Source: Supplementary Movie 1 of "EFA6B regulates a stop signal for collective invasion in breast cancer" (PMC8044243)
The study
The authors use CRISPR/Cas9 to knock out PSD4, the gene encoding EFA6B (an exchange factor for the small G protein ARF6), in MCF10A, a non-transformed human mammary epithelial line, and test how the cells behave in 3D collagen I.

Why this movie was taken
To follow living aggregates over time, complementing fixed images. Aggregates were preformed for 48 h, then embedded in fibrillar collagen I; imaging began 24-48 h later, so 0h is not the moment of embedding. Phase contrast, 20x objective, greyscale, no fluorescent marker. Six panels, each a separate recording. Left: wild type (WT, top) and control guide RNA (WT sgCtl, bottom). Middle: homozygous knock-out clone KO2, twice. Right: homozygous knock-out clone KO55, twice. Clock printed in each panel, 0h to 64h. Images were taken every 2 h, except every 4 h for WT sgCtl and top KO2, so panels may update at different rates. Scale bar 50 µm.

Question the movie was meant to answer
How do the shape, outline and surroundings of each aggregate change over 64 h, and do control and knock-out aggregates differ?

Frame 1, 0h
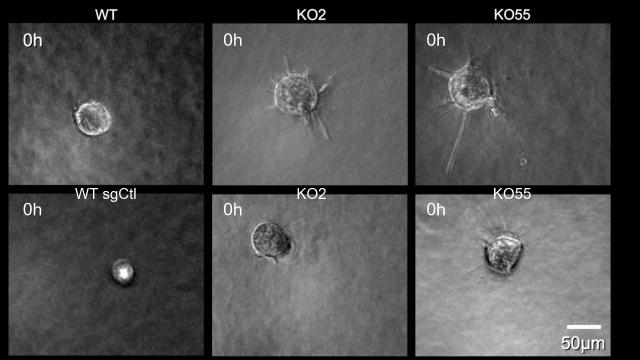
Each panel follows one cluster of MCF10A mammary epithelial cells held together by cadherin junctions and surrounded by fibrillar collagen I, which the cells can grip through integrins, pull on and, with proteases, cut. In other work, such cells tend to form compact, polarized spheroids, and outward movement requires actin-driven protrusion, contractility and often matrix degradation. EFA6B loads ARF6 with GTP, and ARF6 regulates membrane recycling and cortical actin. EFA6B loss could therefore alter junctions, adhesion or protease delivery; the experiment asks whether it releases cells into the matrix.

The aggregates have already spent 24-48 h in collagen, and the genotypes already differ. Both controls are compact with a smooth boundary, as expected if the cells keep their tension and contacts within the cluster. The upper KO2 aggregate extends several thin processes, and the upper KO55 sends one roughly 90 µm into the gel, longer than the cluster is wide. Lower KO55 bears fine, short spikes, whereas lower KO2 is still nearly round with a single small spur, so knock-outs are probably at different stages of protrusion. Without markers, I cannot tell whether the long processes are extensions of single cells, or collagen fibres pulled into line beside them. Control clusters are also smaller, particularly sgCtl, so cell number could contribute.

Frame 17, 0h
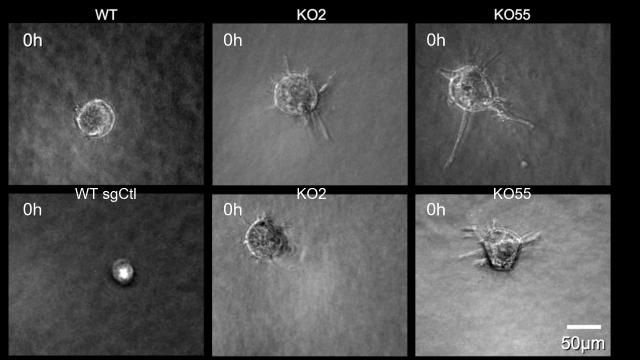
The knock-out aggregates are actively remodelling their edges, extending some processes while others shorten. Upper KO55 now has a process reaching roughly 60 µm from the site where a lumpy knob sat, while its upper-left process has shortened and its long lower one is slightly shorter and bent. Lower KO55 has replaced fine spikes with several thicker arms and a tapered body, and the nearly round lower KO2 now bears short spikes. This fits actin-driven protrusion with integrin grip on collagen, though adhesion and force are not visible here. The new KO55 process has a textured base continuous with the cluster, favouring a cell extension over aligned collagen alone.

Wild type stays round and spike-free, perhaps slightly larger. The clocks still read 0h, but these four panels have each advanced one image, probably 2 h; sgCtl and upper KO2 have not updated, so their stillness is uninformative. Because each change appears in one step, refocusing could have revealed some processes already present.

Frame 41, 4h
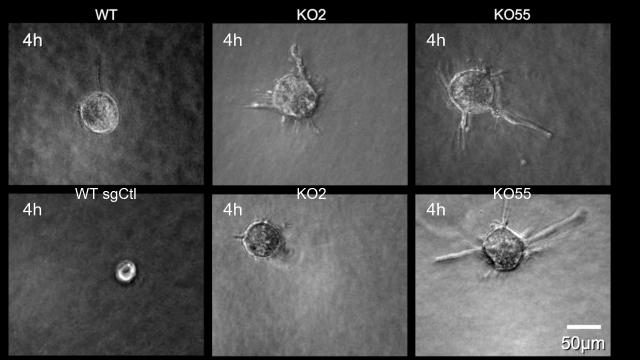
The knock-out aggregates keep turning over their processes, now with fewer but longer ones. Lower KO55 has drawn its tapered body back into a compact polygon while two opposite arms lengthened to roughly 70 and 100 µm, most of it within one image step. Growth that fast, with the cluster no bigger, points to protrusion rather than division, probably actin-driven and steadied by integrin grip on collagen. Upper KO55 lost its long lower process, leaving short branched spikes, but its other arm lengthened by about 30 µm and then held. Upper KO2 swapped its lower processes for a knobbly upper one and left-hand spikes. Loss of a process could be retraction or a tilt out of focus. No cell has visibly detached. Lower KO2 changed little.

Wild type stays round, but a thin line, about 40 µm long, now rises from it: a fine protrusion or a collagen fibre under tension, so controls may not be wholly inert. The dark centre in sgCtl is probably refocusing, not a lumen.

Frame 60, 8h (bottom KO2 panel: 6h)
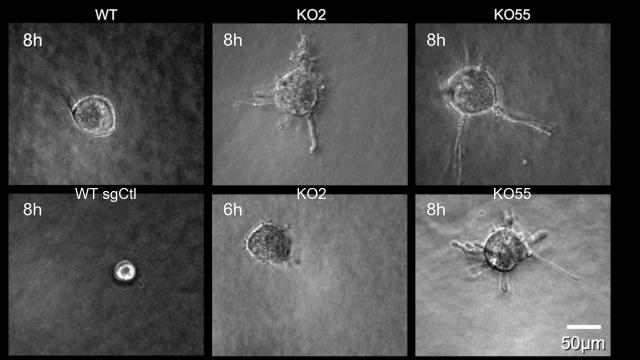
The knock-out aggregates now show that their long arms are reversible. Lower KO55 first extended several arms, then within one image step (probably 2 h) drew most of them in: the left arm is now a cluster of thick, looped fingers about 45 µm long and the main right arm a stub of about 35 µm. In the same step, however, a thin lower-right process lengthened from about 55 to 80 µm. Withdrawal was therefore local to certain arms, through contraction or lost grip on collagen, rather than a contraction of the whole aggregate; a focus shift could hide some arms. Upper KO55 nearly doubled its lower arms to about 95 µm while its right arm kept its length and splayed at the tip, perhaps probing collagen. Upper KO2 extended a new lower process of about 50 µm and kept its knobbly upper one, which broadened at its base. Lower KO2 lost its spur, and no cell has clearly detached.

Wild type stays compact, but its upward line has gone and another now meets a pointed corner of its edge. That local distortion suggests tension, through a transient protrusion or an attached collagen fibre. sgCtl remains round.

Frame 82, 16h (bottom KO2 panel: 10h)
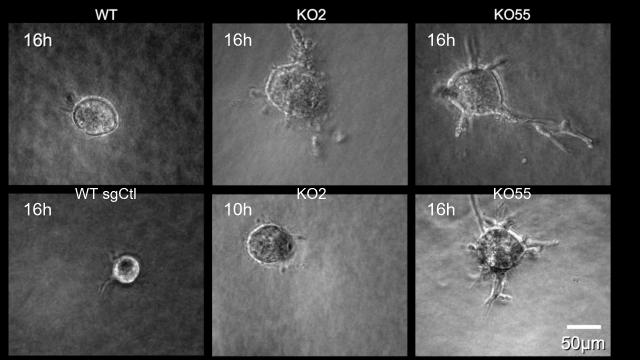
The knock-out aggregates are now turning some simple arms into branched or thicker ones. Upper KO2's upper process, a knobbly thread about 15 µm wide at 4h, reaches the edge of the field by 12h and is a lobed strand about 35 µm wide at its base by 16h. That is wide enough for several cells to be moving out together, and is so far the best candidate for collective invasion, though no nuclei are resolved. Its lower process breaks into pieces beyond the edge: cell detachment, fragmentation or partial defocus all fit. Upper KO55's right arm lengthens from about 90 to 140 µm; a thick bulge first appears midway, perhaps a cell body moving along the arm, and near it the arm then forks. Meanwhile its lower arm shortens stepwise from about 95 to 35 µm, more like gradual retraction than a single loss of focus, and a dark, blurred outgrowth builds at the opposite pole. Lower KO55 keeps a long upper arm and a forked lower one, while its right process is replaced by a shorter, differently angled arm. Lower KO2, only 4 h further on, stays nearly round.

Wild type loses its pointed corner and rounds up, so that pull was transient. sgCtl looks larger, perhaps through proliferation or refocusing, and gains a fine line about 25 µm long beside it. Controls are quieter, not inert.

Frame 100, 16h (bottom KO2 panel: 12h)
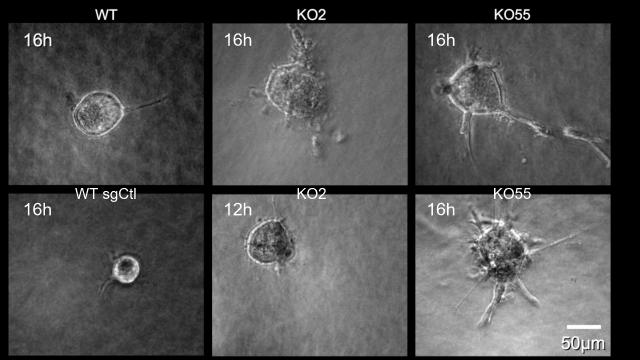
The upper KO55 aggregate may be moving from extending an arm to releasing a cell along it. Its right arm lengthens from about 140 to at least 175 µm, reaching the edge of the field, and the fork resolves into a single path. A gap of roughly 20 µm now separates an inner strand from a thick-headed outer segment. This strengthens the guess that a cell body is travelling outward, perhaps as a leader cell losing contact with its follower, but a thin or out-of-focus link could still join them. The aggregate also gains a slender lower process of about 90 µm, faint toward its tip.

Lower KO55 roughens all round, extends a straight right process of about 90 µm and carries two separate lower arms of about 70 and 45 µm; its long upper arm is no longer visible. Lower KO2 changes from round to angular with fine spikes, probably an early loss of smooth boundary tension.

Wild type forms another pointed corner, with a line of about 60 µm running from it, so even control cells engage the matrix, without forming a thick strand. sgCtl and upper KO2 have not updated.

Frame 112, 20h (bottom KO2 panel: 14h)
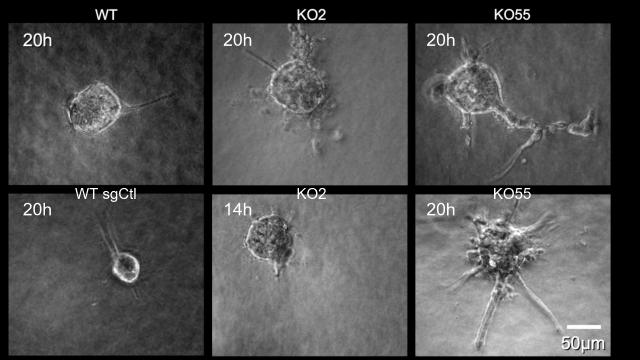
The upper KO55 aggregate is building a branched strand rather than simply shedding a cell. In the first of two image steps, a continuous forked arm spans the previous gap, so that gap no longer supports a lost follower, and defocus or rapid rearrangement fits better. The downward branch then lengthens from about 60 to 100 µm, the inner arm thickens, and the far end becomes an angular swelling about 35 µm wide on a thin, beaded neck. This swelling could be a cell body pulling against collagen, but no nucleus is resolved. A slender lower process shortens, leaving an isolated piece: retraction, breakage or defocus.

Upper KO2's upper strand is now about 40 µm wide and grainy like the aggregate itself, supporting several cells entering it; the aggregate also gains a straight process of about 50 µm. Lower KO55 loses its right process while its two lower arms lengthen from about 70 and 45 to roughly 105 µm each, then its body turns lumpy, perhaps as junctional tension becomes uneven. Lower KO2 keeps only a short stub.

Wild type's line persists and reaches about 80 µm, while sgCtl becomes egg-shaped beneath two parallel lines of about 60 µm. Control cells therefore probably pull on the matrix too, without forming thick, branching arms.

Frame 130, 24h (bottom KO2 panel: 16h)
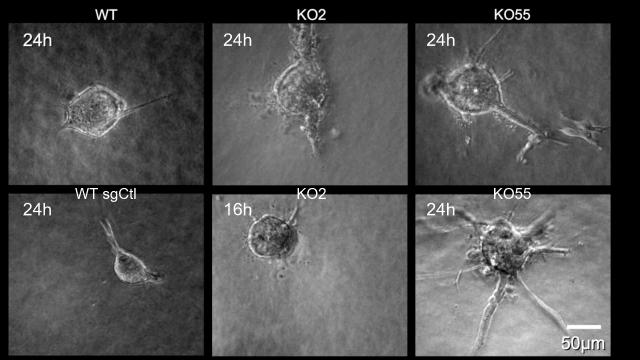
Control clusters are now being stretched along one axis, as if they were pulling on collagen at opposite ends. Wild type becomes lemon-shaped, its right point continuous with the persisting line, and sgCtl becomes a spindle with a short tail opposite a forked process of about 60 µm. That process replaces the two parallel lines and tapers out of the cluster, so it is probably a protrusion following aligned collagen. My contrast between controls and knock-outs is therefore one of degree.

Upper KO2 is extending from two opposite poles: its grainy upper strand, about 45 µm wide, still runs out of the field, and below it a continuous tapered arm of about 65 µm forms where the pieces lay, weakening shedding as their explanation. Its straight left process is gone. Upper KO55 also becomes two-ended, as the blurred outgrowth opposite its right arm reaches the edge of the field. The right arm straightens, perhaps under tension, while its lower branch shortens to about 45 µm and its distal swelling splays into fingers, more like a protrusive tip than a rounded cell. Lower KO55 keeps both lower arms and adds blurred ones at its upper corners. Lower KO2 rounds up, trading its stub for an upper process.

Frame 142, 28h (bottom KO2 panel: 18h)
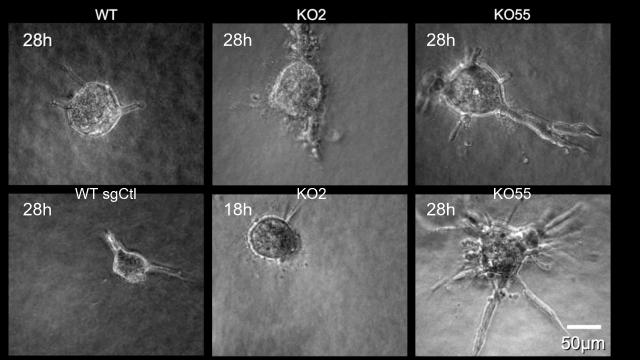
The KO55 aggregates now begin to consolidate exploratory arms into thicker, persistent ones, as upper KO2 has already done. In upper KO55, the downward branch disappears in the first image step as parallel processes gather along the main arm. An angular body briefly sits apart near the tip, but by 28h it is no longer distinct and the arm is a broader, forked strand about 150 µm long, still joined to the aggregate. Rejoining, retraction or defocus could each explain the lost body, so escape is not shown. The thicker base probably reflects cells entering the arm together, although no nuclei confirm this. The blurred outgrowth at the opposite pole persists. Lower KO55 loses most of its rounded outline, fanning out arms from its upper corners and looped fingers while its two long lower arms persist. Upper KO2 keeps its upper strand and its lower arm; lower KO2 changes little.

Wild type relaxes from lemon-shaped to round: a long, thin line opposite its right process appears, then only short processes and a fine upper line remain. sgCtl shortens its forked process but extends another, about 60 µm long, at the opposite pole, consistent with two-ended traction. Controls thus protrude too, but remain less branched.

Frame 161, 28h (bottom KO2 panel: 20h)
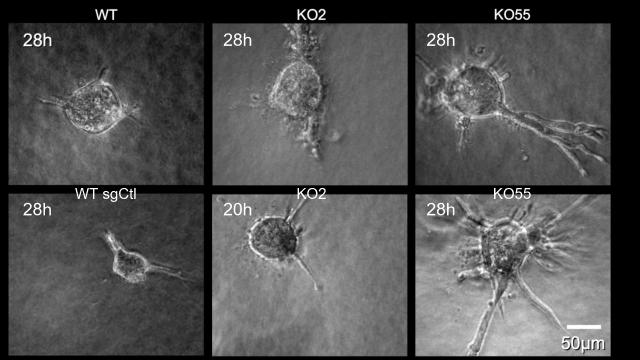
The upper KO55 strand is now fanning out at its front while staying joined to the aggregate. Two branches diverge below the main arm, the longer running at least 70 µm into gel that looked empty one image earlier, while the upper path breaks into spindle-shaped swellings. These could be cells in file or gaps between parallel processes; without nuclei I cannot decide. Several tips on one shared base fit collective invasion with competing protrusive fronts better than single-cell escape.

Lower KO2 sends out a second arm, about 55 µm with a small knob at its tip, in one image step; the upper process it has held since 16h is now at least 40 µm long, running out of the field. This supports the idea that this aggregate was delayed rather than non-invasive. Lower KO55 regains a rounder body as looped fingers give way to fine radial spikes, by recompaction or refocusing, yet both long lower arms persist, one with a broader base.

Wild type becomes angular, with a left process of about 40 µm and a short upper one, still unbranched. sgCtl and upper KO2 have not updated.

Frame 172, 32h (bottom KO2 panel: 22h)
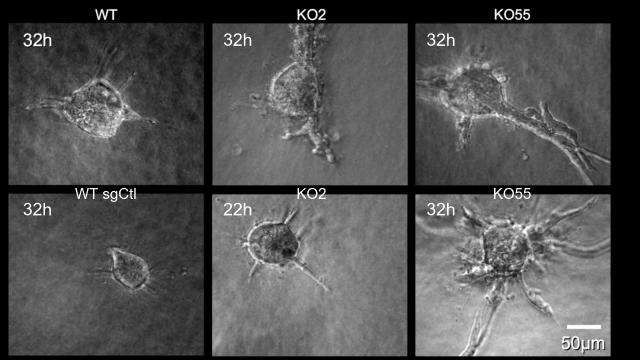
The knock-out strands are now maturing at their bases while their tips remain plastic. Upper KO55's two lower branches grow to the field edge in the first image step, and the aggregate narrows smoothly into a thick shared base, as if cells are being drawn into the arm. The upper path first shortens to a blunt, rounded finger, then gives way to an undulating strand along the main arm with an upward side branch. This fits competing fronts, of which the lower ones hold. At the opposite pole the blurred outgrowth resolves into a bundle roughly 60 µm across at the field edge, so this aggregate is invading in two directions.

Upper KO2's lower arm thickens into a lobed, branched strand that runs up the flank to the broad upper one, possibly sharing a collagen track. Lower KO55 sends long arms from its upper right corner to the field edge, while one long lower arm shortens from about 95 to 70 µm and becomes ragged, so persistence is not permanent. Lower KO2 keeps its arm, now about 65 µm, and adds another.

sgCtl loses both long processes and becomes a teardrop, leaving faint specks along the old right path. Wild type extends thin processes from several corners. Controls therefore protrude without consolidating strands so far.

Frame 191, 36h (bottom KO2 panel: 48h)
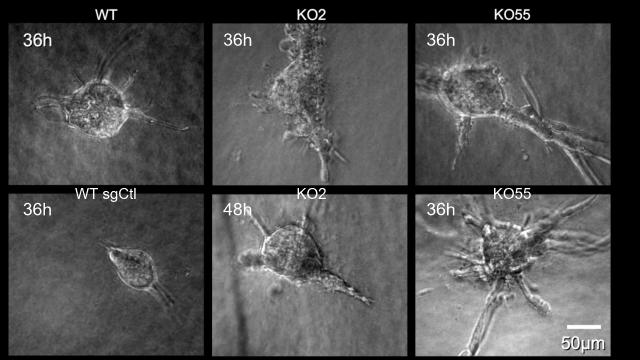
The lower KO2 aggregate now carries a thick, tapered strand where it had a thin arm, but its clock jumps from 22h to 48h, so this is not a 4 h burst. The wider-field recording of this aggregate carries the same gap and keeps the same neighbours in view, so it is the same aggregate. Its process of about 65 µm has become a roughly 90 µm cone with a broad, grainy base. Cells probably entered the arm collectively, perhaps along a collagen track it had aligned, although no nuclei confirm this. A blurred lobe protrudes opposite, toward a new dark boundary beside the aggregate; the wider field shows this as the edge of textured material, perhaps cells from a large neighbour, so its surroundings changed too. This supports delayed invasion.

Upper KO2 loses its rounded body into the strand along its flank, whose upper part is now about 55 µm wide, and a smooth, club-ended process leads below. Upper KO55 keeps its main arm while side branches rearrange; lower KO55 becomes angular, and its shortened ragged arm thickens.

Wild type's right process lengthens to about 90 µm, and sgCtl regains a spindle shape with a forked tail. Their bodies remain compact, so the clearer difference from the knock-outs is strand thickening, not protrusion itself.

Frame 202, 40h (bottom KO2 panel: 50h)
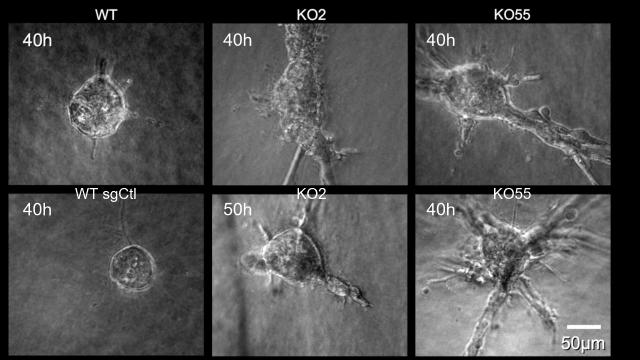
The controls and knock-outs now diverge in what follows protrusion: control clusters let go and round up, while knock-out clusters keep feeding their strands. Wild type loses its left loop and then its 90 µm right process, leaving specks along that path, and keeps a short upper process plus a new lower one of about 30 µm. sgCtl turns from spindle to sphere, with one fine line of about 60 µm. Released grip on collagen followed by cortical and junctional tension would explain this rounding.

Lower KO55's ragged arm first bears a cluster of small knobs at its tip, perhaps blebs or short protrusions, then becomes smooth and lengthens from about 70 to 85 µm; the other lower arm broadens as the body narrows toward it. Upper KO2 becomes a column with a second straight leg. Upper KO55's arm stays thick, with rounded bulges on its flank. In lower KO2, the cone narrows to a neck behind lobed swellings, probably cells advancing in file, though still connected and without visible nuclei.

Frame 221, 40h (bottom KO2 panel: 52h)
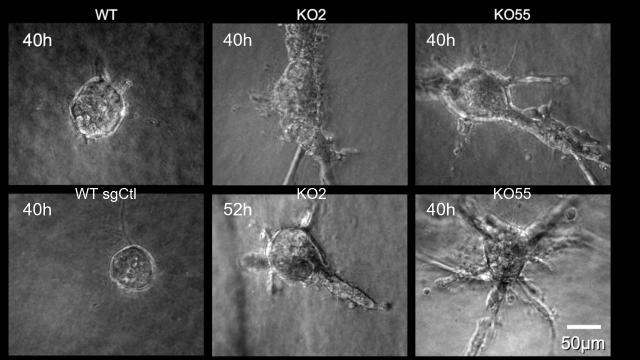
The knock-out aggregates keep their strands but rearrange them, with arms narrowing and filling out within one image step, probably 2 h. In lower KO2, the neck and lobes give way to a smooth, continuous cone reaching slightly farther, while the body rounds up. The lobes were therefore a passing shape, which weakens my reading of cells in file; cells packing into the strand, or a focus change, fits as well. A small dark body lies just beyond the tip, but I cannot tell whether it came from the strand.

Lower KO55 extends a straight left process of about 95 µm beside a thicker finger. One lower arm thins and curves onward, while the other pinches near its base ahead of a swelling, perhaps a cell body moving within it. Upper KO55's short upper process lengthens from about 50 to 85 µm, and its main arm becomes rougher.

Wild type loses its lower process and stays compact, supporting release rather than consolidation. sgCtl and upper KO2 have not updated.

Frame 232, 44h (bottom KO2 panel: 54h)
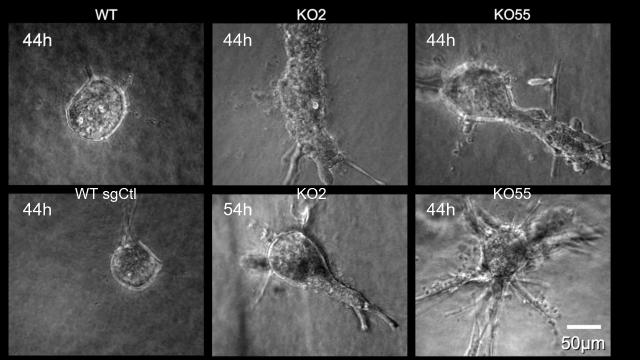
The knock-out strands keep advancing from broad shared bases while their thin side arms break up. Lower KO2 splits its cone into two prongs of about 40 µm in one step and reaches farther, probably two protrusive fronts drawing one multicellular strand. Upper KO55 thickens its main arm into a grainy distal swelling, consistent with cells accumulating there; its straight lower leg persists through the first step, then gives way to knobs. Its upper process loses its link to the aggregate, leaving a piece of about 35 µm. A straight process about 65 µm long, rising from a bulge on the main arm that bore only a short spike one image earlier, now crosses the tip of this piece. Its origin on the arm points to a cell protrusion rather than a collagen fibre. In lower KO55, one lower arm becomes a row of beads while the body rounds up: retraction leaving remnants, membrane fragmentation or cell death all fit. Upper KO2 extends a thin process of about 70 µm.

Wild type forms a pointed corner, then rounds up within one step. sgCtl regrows parallel processes of about 60 µm from a drawn-out pole and gains an opposite corner, so its earlier release was temporary, but its body remains compact.

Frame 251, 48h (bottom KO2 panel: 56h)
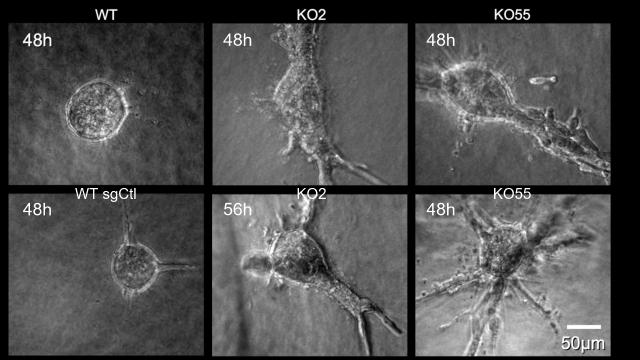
The knock-out strands are now being driven forward by tips that grow while thin accessory processes are lost. Lower KO2 lengthens one prong from about 40 to at least 65 µm, out of the field, in one image step, probably 2 h, and the other to about 60 µm, while its body becomes angular as it narrows into the shared strand. At its upper pole the process that was a short bright stub is now a thick arm reaching the field edge, so this aggregate, too, extends in more than one direction. Traction at the prongs is likely but not measured. Upper KO55 loses the straight lines above and below its arm, yet the isolated piece stays sharp, so a simple focus shift is unlikely and withdrawn processes fit best. Its swollen arm elongates and sprouts knobs. In lower KO55, the beaded arm regains a continuous base, making death of that whole arm less likely. Upper KO2 narrows at one end and thickens its thin lower process.

Wild type rounds up with only stubs. sgCtl turns its corner into parallel processes of about 55 µm, roughly at right angles to its persisting one, but stays round: protrusion without feeding cells outward.

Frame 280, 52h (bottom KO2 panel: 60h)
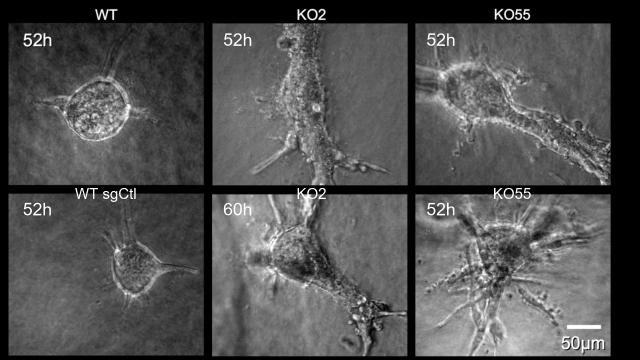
The knock-out strands are now being kept while their protrusive fronts collapse and rebuild. Lower KO2 loses both long prongs in one 2 h step, leaving a knot of rounded swellings, from which a thin process of about 40 µm and a shorter pointed one have emerged by 60h. Blebbing, cells rounding up or local death could make such a knot, but renewed protrusion argues against death of the whole front. My earlier picture of two prongs steadily drawing the strand forward therefore needs correcting: those fronts were reversible.

In upper KO55, knobs on the arm grow into straight processes of about 50 µm, then vanish, leaving a thick strand. Its isolated piece changes shape and then disappears in the same step in which a bead-tipped process appears on the nearby flank; the piece may have been drawn back into the aggregate, though withdrawal out of focus also fits. Upper KO2 becomes a more even column with a new straight leg.

Wild type regrows processes on three sides, close to where its 36h processes stood, as if collagen left aligned there were being gripped again, yet stays round. sgCtl is drawn into an angular teardrop with several upper processes, probably by traction, still without a thick strand.

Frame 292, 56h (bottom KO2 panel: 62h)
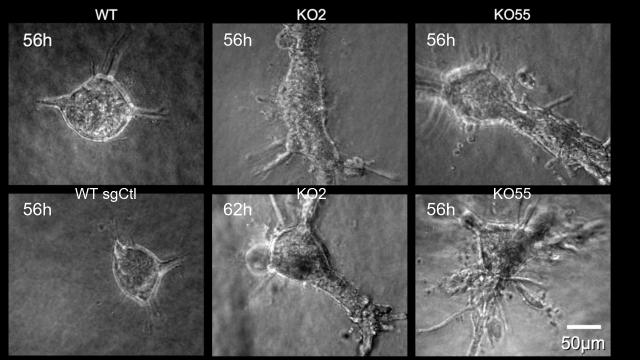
The knock-out aggregates are now pulled taut between their thick strands, while control clusters are stretched but remain compact. Lower KO55 draws into a triangle with straight edges between its arms, as expected if anchored arms pull against contractile cortex and junctions; a lumpy tangle of fingers then builds at its lower flank. Upper KO55's arm widens into a grainy distal mass with a new side process of about 40 µm. The bead that tipped its curled upper process now sits apart as a granular body about 25 µm across: the best candidate so far for a released cell, though a thin or out-of-focus link, or a dying fragment, remains possible.

Lower KO2 keeps its strand and knotted front; the blurred lobe opposite resolves into a smooth sphere of about 35 µm, perhaps a large bleb, a swollen cell or refocusing. Upper KO2 splays one leg into parallel processes.

Wild type becomes lemon-shaped between opposite processes, whereas sgCtl shortens its right process from about 55 to 30 µm and loses upper ones, leaving specks. Neither feeds a thick strand.

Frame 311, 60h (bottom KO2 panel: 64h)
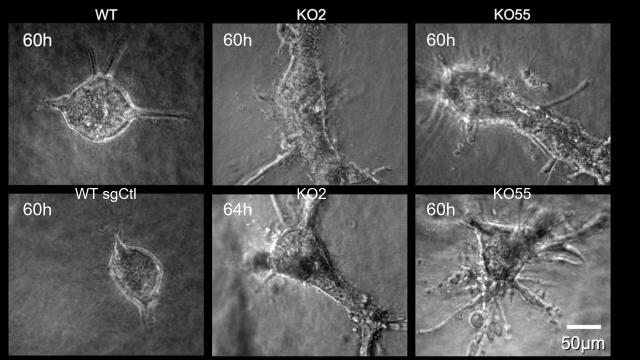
The knock-out aggregates are now holding their multicellular strands under tension while rebuilding the protrusive edges. Lower KO2's knotted front opens into several straight processes, and the strand behind it broadens with a taut edge, so that knot was a phase of front turnover rather than death of the whole front. Its neighbouring sphere turns dark and blurred; refocusing fits best, leaving its identity unresolved. Upper KO2 replaces its splayed processes with one straight leg of about 100 µm. Upper KO55 extends its side process from about 45 to 70 µm while its thick arm persists. Its granular body narrows and sends out a blunt projection of about 20 µm and a fine line, which favours a living, protruding cell over a dying fragment, whether or not an unseen link still holds it. Lower KO55 stays triangular as its tangle opens into radial arms, one bearing a rounded swelling.

Wild type lengthens its right process from about 50 to 75 µm, and sgCtl loses its right process and becomes a spindle along a new axis. Traction probably shifts between anchor points; in other work mammary acini rotate as a whole (PMC4686989), and turning between images 4 h apart could also move the axis. Both bodies stay compact without a thick strand.

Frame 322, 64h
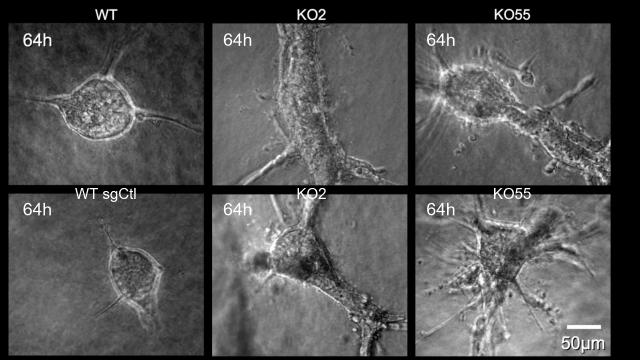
By 64h the two genotypes differ mainly in what they do with their protrusions: knock-out aggregates keep thick, probably multicellular strands, while control clusters extend thin processes from a compact body. Upper KO55 keeps its grainy arm, but the arm's base narrows to a neck while the aggregate rounds behind it, perhaps as cells shift outward or junctional tension rises. Its granular body first elongates, pointing a tail back toward the aggregate, then becomes a smooth teardrop about 20 µm wide on a curved, tapering process of about 45 µm that reaches the aggregate's edge, with a second thin process beyond it. Rejoining, or a link that had been out of focus, fits better than release or death. Upper KO2 smooths into an even column and keeps its leg. Lower KO55 stays anchored between arms as its lower tangle rearranges. Lower KO2 has not updated.

Wild type lengthens its left process from about 30 to 75 µm, and sgCtl adds a lateral process of about 50 µm; neither feeds a strand. EFA6B loss thus probably favours stable collective invasion, but only a few aggregates are shown, and ARF6 activity, traction and proteolysis were not measured.

